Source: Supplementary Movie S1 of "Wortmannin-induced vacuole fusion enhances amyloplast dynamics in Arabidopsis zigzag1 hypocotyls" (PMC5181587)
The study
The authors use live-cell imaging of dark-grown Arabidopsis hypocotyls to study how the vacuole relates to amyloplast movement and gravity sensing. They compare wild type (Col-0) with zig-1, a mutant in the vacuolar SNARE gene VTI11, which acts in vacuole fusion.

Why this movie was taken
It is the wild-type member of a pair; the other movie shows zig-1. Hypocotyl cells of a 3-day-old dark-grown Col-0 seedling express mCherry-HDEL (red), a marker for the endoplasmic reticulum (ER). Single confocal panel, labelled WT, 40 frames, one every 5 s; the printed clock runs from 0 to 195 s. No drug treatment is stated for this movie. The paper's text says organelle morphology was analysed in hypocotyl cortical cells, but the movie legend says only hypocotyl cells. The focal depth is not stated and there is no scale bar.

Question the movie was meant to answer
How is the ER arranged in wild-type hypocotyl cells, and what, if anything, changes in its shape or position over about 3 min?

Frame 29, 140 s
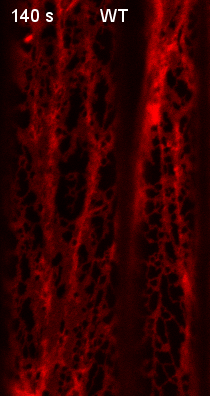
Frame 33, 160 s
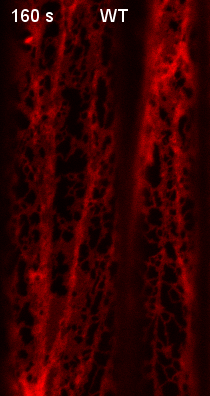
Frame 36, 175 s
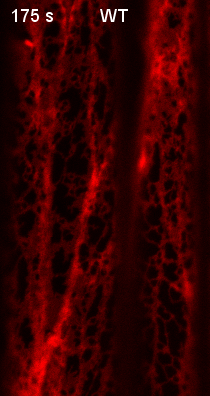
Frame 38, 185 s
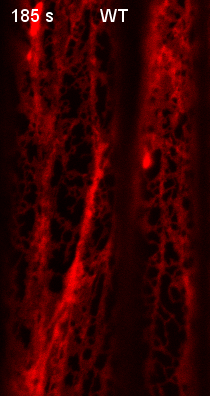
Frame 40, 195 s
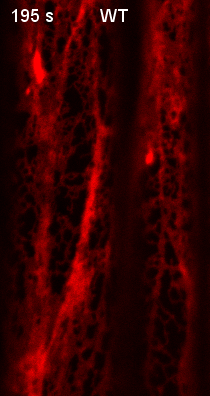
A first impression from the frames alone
A parked rod is released as a much larger spindle arrives on the same strand. Seen: the small rod stays within about its own length from 110 to 175 s, only pivoting. The large spindle enters at 180 s, and the rod then turns lengthwise and travels the same way, ending beside the strand at 195 s. Inference: a local actin-myosin flow or a newly engaged track may switch on and release parked cargo, or the large body may drag cytoplasm and ER with it. Either would make large cargo or flow fronts a trigger for motion in their surroundings. There is only one event, so coincidence is possible.

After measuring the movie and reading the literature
Parked rod leaves as a bigger one arrives
In one plant cell a small ER-filled rod that had only pivoted for about a minute swung round and travelled along a strand just as a much larger body entered the same strand, but this was seen once and cannot tell a trigger from shared flow or coincidence.

What cannot be tested comes first. There is one large-body arrival at a parked rod, in one cell, so no chance rate exists. Flow was not measured, no cytoskeleton marker was imaged, and the spindle's path before 180 s lies outside the frame.

What is seen matches the first reader. A small bright rod, probably an ER body (the paper names such bodies in WT; Fig. 6 shows similar shapes), keeps its centre within about 1 px SD from 110 to 160 s while pivoting. Between 175 and 180 s it swings lengthwise about its strand-side end, which stays at y 45.1. Only from 180 to 185 s do both ends move along the cell, and its steps then grow: 6.6, 15 and 22 px per frame. A much larger spindle appears at the top edge at 180 s and follows on the same strand at about 4-6 px/s, closing the gap from about 35 to 10-16 px at 185 s and about 8 px at 190 s. The rod merges with bright ER at 190 s, so its identity at 190-195 s is inferred.

Does the spindle release it? The turn happens with the spindle still about 35 px away, which speaks against contact. My first reading, that the rod was already creeping from 165 s, did not hold: its centre is 3-4 SD off baseline but its ends are within 2.2 SD, so pivoting may explain it. True travel therefore starts within the same frames as the approach, and a short-range push or drag cannot be ruled out.

Shared streaming remains the best guess, at about 45%. ER on the strand brightens from 48 to 87 before departure while flanks stay flat or fall, and dense ER strands mark ER streaming. But such brightening is common: 14% of patches in this cell reach 1.5-fold in 45 s, and 31% of those bright at the end. Strand ER shows almost no net shift. In the neighbouring cell a rod left at about 65-70 s with no large body in view and no clear local brightening, though those frames were losing focus. So 1 of 2 departures had a visible large body. Coincidence stands at about 30% and triggering at about 20%.

The zig-1 movie has no comparable body. The source passages, Figs 6, 7 and 9 and the supplement do not report the event. The nearest paper opened, PMC4591342, already describes cargo lying still until it enters a local stream. What is left is one timed example of a known kind.

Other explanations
1. Coincidence: independent stop-and-go of the rod, about 30%. For: n=1; the neighbour rod left with no large body in view. Against: same strand, same direction, and the turn falls in the 5 s interval in which the spindle appears. No chance rate can be computed from one arrival.
2. Trigger by the large body or the ER mass and flow just ahead of it, about 20%. For: true translation starts only at 180-185 s, as the gap closes from about 35 to 10-16 px, and steps then grow 6.6, 15, 22 px. Against: the rod had already turned lengthwise by 180 s at about 35 px; centre shift from 165 s, though that may be pivoting. The spindle's path before 180 s is out of view, so a longer-range effect is not excluded.
3. Artefact or wrong identity after 185 s, about 5%. Against: flat flank intensity and sharpness, no refocus in frames 23-40, same rod size to 185 s.

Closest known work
PMC4591342 (opened, passages), nearest: in N. benthamiana, organelles and inert particles are described as nearly immobile until they enter local streams driven by myosin-MyoB compartments. Same: a parked body that joins a stream. Differs: small organelles, population speeds, no single release timed against a large body.
PMC7094074 (opened, passages): fusiform bodies as trackable particles; dense ER strands as ER streaming. Differs: no release event in the passages read.
PMC13680970 (opened, passages): speeding up one organelle type can speed others; hitchhiking and hydrodynamic models. Differs: engineered motors, population measures.
PMC2435237 (opened, passages): streaming on mechanical stimulation, no match.
PMC5853952, PMC5441911 (search abstracts only): ER flow and actin links.
What is left as new: one timed sequence, pivot then travel of a parked rod with a large body following.

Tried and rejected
Early creep at 165-175 s as proof that the rod started first: dropped, since the ends lie within 2.2 SD of baseline and pivoting can explain it. The 175-180 s step as departure: corrected to a pivot about the strand-side end. Strand thickening as a specific precursor: weakened by the patch null (14% of all, 31% of bright-at-end patches) and by the neighbour rod. Bulk flow by patch correlation: none found, limited sensitivity. Sudden local ER remodelling: no clear jump. Randomised-time test: cannot be run with one arrival. Micrometre calibration: no scale bar. Repeat in zig-1: no comparable bodies.

